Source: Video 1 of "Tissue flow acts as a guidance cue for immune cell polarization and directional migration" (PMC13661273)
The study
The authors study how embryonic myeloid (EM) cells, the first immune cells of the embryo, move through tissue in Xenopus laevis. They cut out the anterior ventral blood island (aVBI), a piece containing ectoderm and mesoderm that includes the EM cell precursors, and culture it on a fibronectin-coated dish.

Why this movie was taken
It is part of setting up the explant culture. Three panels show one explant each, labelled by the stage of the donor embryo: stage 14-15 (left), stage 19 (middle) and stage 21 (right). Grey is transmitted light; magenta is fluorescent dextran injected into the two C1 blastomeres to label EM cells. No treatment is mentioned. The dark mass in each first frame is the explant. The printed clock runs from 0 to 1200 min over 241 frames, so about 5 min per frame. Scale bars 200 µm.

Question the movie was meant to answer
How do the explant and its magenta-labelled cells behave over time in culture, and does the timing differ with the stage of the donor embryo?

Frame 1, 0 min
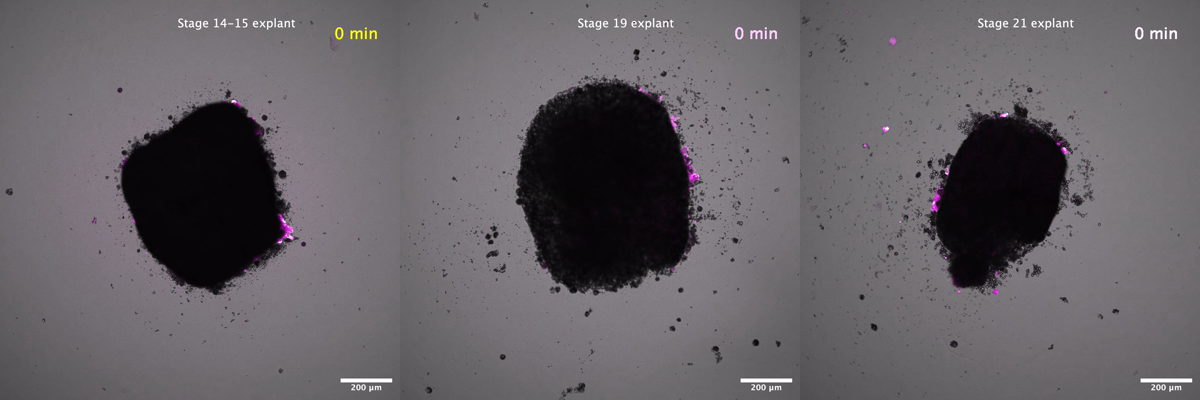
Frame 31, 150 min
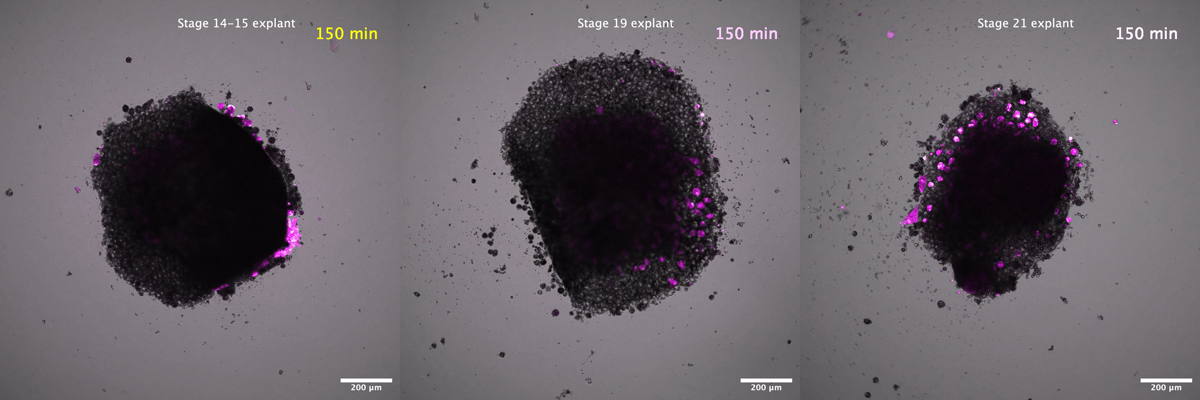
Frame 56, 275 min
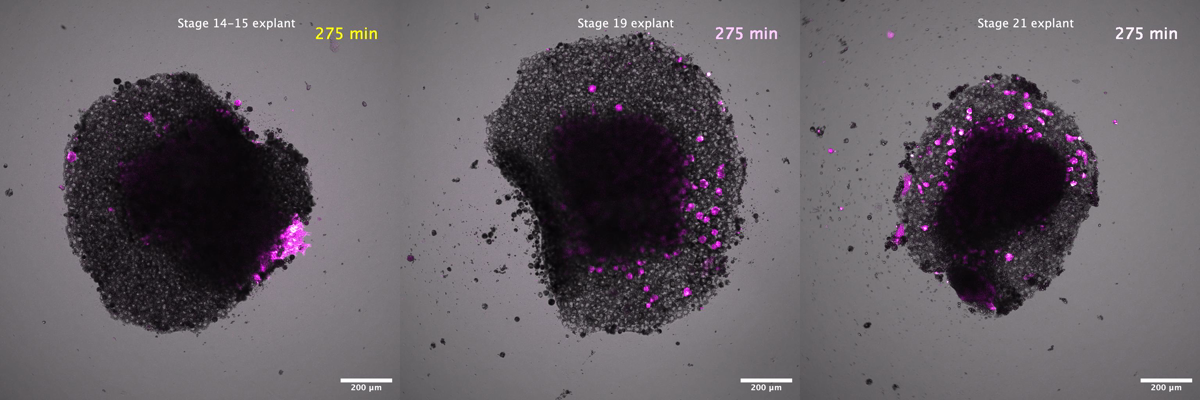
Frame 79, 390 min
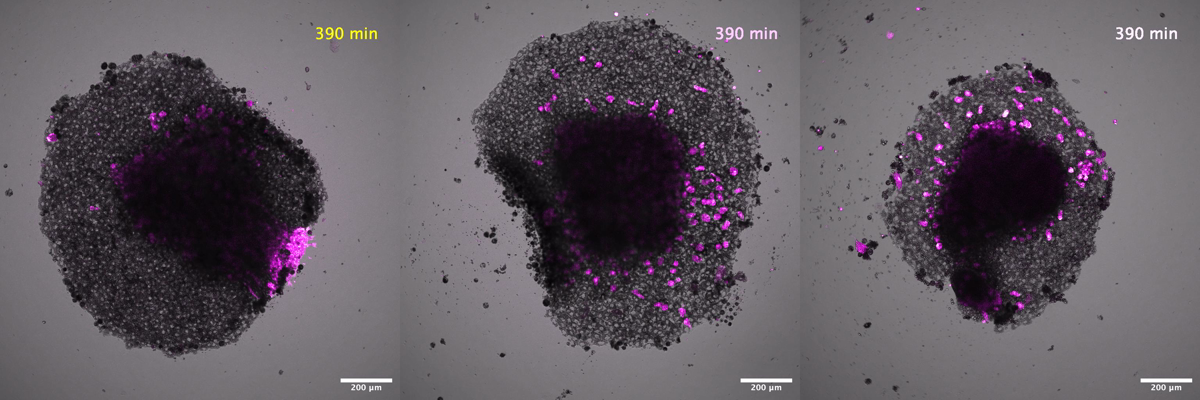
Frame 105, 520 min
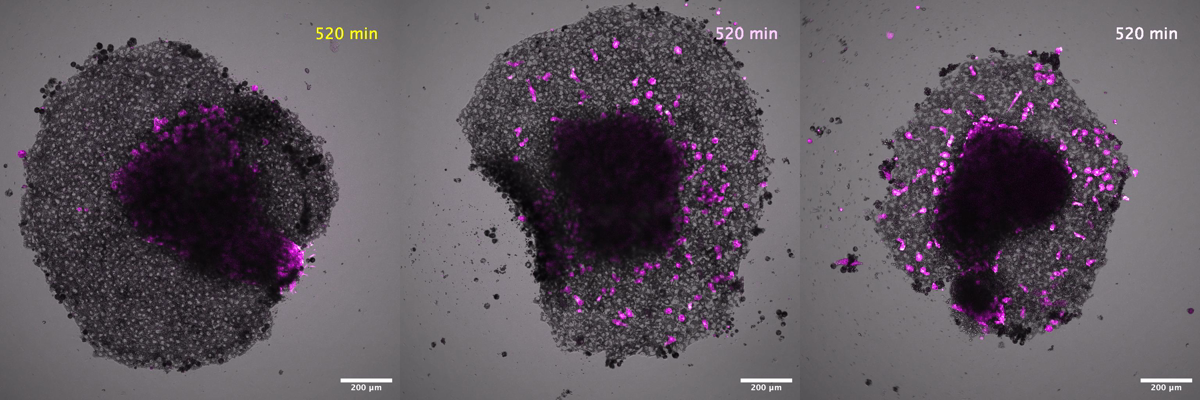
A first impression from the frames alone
The youngest explant's dispersal lag looks longer than the donor age gap, while stages 19 and 21 start together inside their sheets. Seen: stage 19 and 21 labelled cells rearrange by about 390 min, whereas stage 14-15 cells crawl clearly only by about 895-970 min, roughly 8 h later. Established: in standard normal tables the gap from stage 14-15 to stage 19 is only a few hours at 22-24 °C, and stage 19 to 21 less than about two. Inference: a simple autonomous clock predicts a shorter lag unless culture was cool. Explanting at neurula stage may slow or interrupt maturation, for example by removing signals from neighbouring tissue. The older cells' similar onset may be set instead by when the sheet has spread enough to permit movement. Two gates, cell maturity and permissive tissue, fit better than one.

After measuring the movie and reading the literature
Younger explant releases immune cells later, as already reported
In the one explant filmed per stage, immune cells left the youngest frog-embryo explant about 7-9 hours after the two older ones, a delay the source paper itself reports (as 6-8 hours) and matches to the donors' age difference at a cool 16.5 °C.

What cannot be tested comes first: there is one explant per stage, the temperature of this recording is not stated, and Extended Data Fig. 1, which shows the experiment, could not be opened. Cause is therefore inferred.

Embryonic myeloid cells must mature before they leave the blood island. The first reader saw them leave a stage 14-15 explant about 8 h after stage 19 and 21 explants, judged this longer than the donors' age gap, and proposed that explanting slows young cells while a tissue gate times older ones.

The lag is real in these three explants. The youngest reaches 20-60 cells in the sheet 6.7-8.2 h after stage 19 and 7.4-8.8 h after stage 21. Measured against each explant's final count, the lag is 4-8.6 h and stage 21 leads stage 19 by up to 2 h. In the 360-min bin, 21 of 78 tracked stage 19 cells and 27 of 85 stage 21 cells crawl faster than 1 µm/min beyond tissue flow, against 2 of 31 in stage 14-15, which reaches 39 of 120 at 960 min. Late emergence is visible by eye.

The claim of an excess rests on tables for 22-24 °C. The paper reports a 6-8 h delay and calls it roughly the difference in embryos grown at 16.5 °C. Published activation energies stretch the standard 3.25-4.5 h from stage 14-15 to 19 to about 5.5-11 h, which contains the observed lag. Two points go against a pure clock: the lag behind stage 21 is at or below the 8.5-15 h it predicts, and at 21.5 °C, used in another experiment, an excess of 1-4 h over stage 19 would remain.

In the youngest explant a spread sheet was not enough: at 390 min it covered 1.10 mm2 against 0.79 in stage 21, with few cells emerging. For the older two, a minimum time for adhesion and spreading could explain the near tie. But comparable explants vary by hours: a Video 12 control releases most cells after 10-12 h, Video 3 shows cells in its sheet by 3-5 h (by eye; count contaminated). The tie cannot carry a mechanism.

Intact embryos start this migration around stage 22. Verdict: observation confirmed (1 explant per stage) and already reported and explained in the source paper; the excess lag and the two gates are not established. A recorded temperature, time since dissection and replicate explants beside staged siblings would decide.

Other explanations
1) Explanting at neurula stage slows maturation (first reader). For: excess lag if culture was near 21.5 °C. Against: the paper's 16.5 °C comparison; the lag behind stage 21 is not above the cool expectation. Not excluded, about 0.12. 
2) Two gates, cell maturity plus permissive sheet. Youngest explant: sheet spread is not sufficient for release, since its sheet was larger than stage 21's hours before its cells came out (n = 1; the Video 12 control looks the same). Older two: onset nearly together despite an expected 3-4 h gap at 16.5 °C fits a minimum time for adhesion and spreading; against, the stage 21 explant starts with the smallest sheet, and sheet spread cannot be separated from time in culture. As an addition to the clock, about 0.15. 
3) Explant-to-explant variation in labelling, size, orientation or time since dissection (Methods: at least 3 h adhesion). Video 12 against Video 3 shows hours of spread. Could explain the stage 19/21 tie and the exact size of the lag; as sole cause about 0.2. 
4) Display, focus or detection artefact: <0.05; late emergence is plain by eye. 
Rivals 1-3 can coexist, so figures need not sum to 1.

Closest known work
Nearest: PMC13661273 (source, opened): same observation, same movie, explained by development at 16.5 °C. Left over: only that the stage 19 and 21 explants start closer together than that clock predicts, in one explant each. PMC3157588 (opened): myeloid cells in intact X. laevis fluoresce by stage 22 as they begin migration; same cells, no explant stage series. PMC8377445 (opened): temperature scaling of X. laevis development; no myeloid cells. PMC13607135 (opened): myeloid exit from the aVBI scored at stage 24; no donor-age comparison. PMC3623869 (abstract only): zebrafish neural rod polarization follows developmental time rather than local environment; similar question, other tissue. Five searches found no swapped-age test in myeloid cells.

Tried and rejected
Whole-curve alignment: lag depends on scaling (405-460 against 175-315 min) because the youngest curve is steeper and cut off by the movie end; reported, not used as headline. Raw step speed is dominated by detection jitter (medians mostly 0.8-1.1 µm/min), replaced by 15-min displacements minus flow. Counts within 12 µm of the core trip early on edge cells. First Video 3 count failed on a misread scale bar; the repaired count (bar 84 px) still includes rim and background spots.

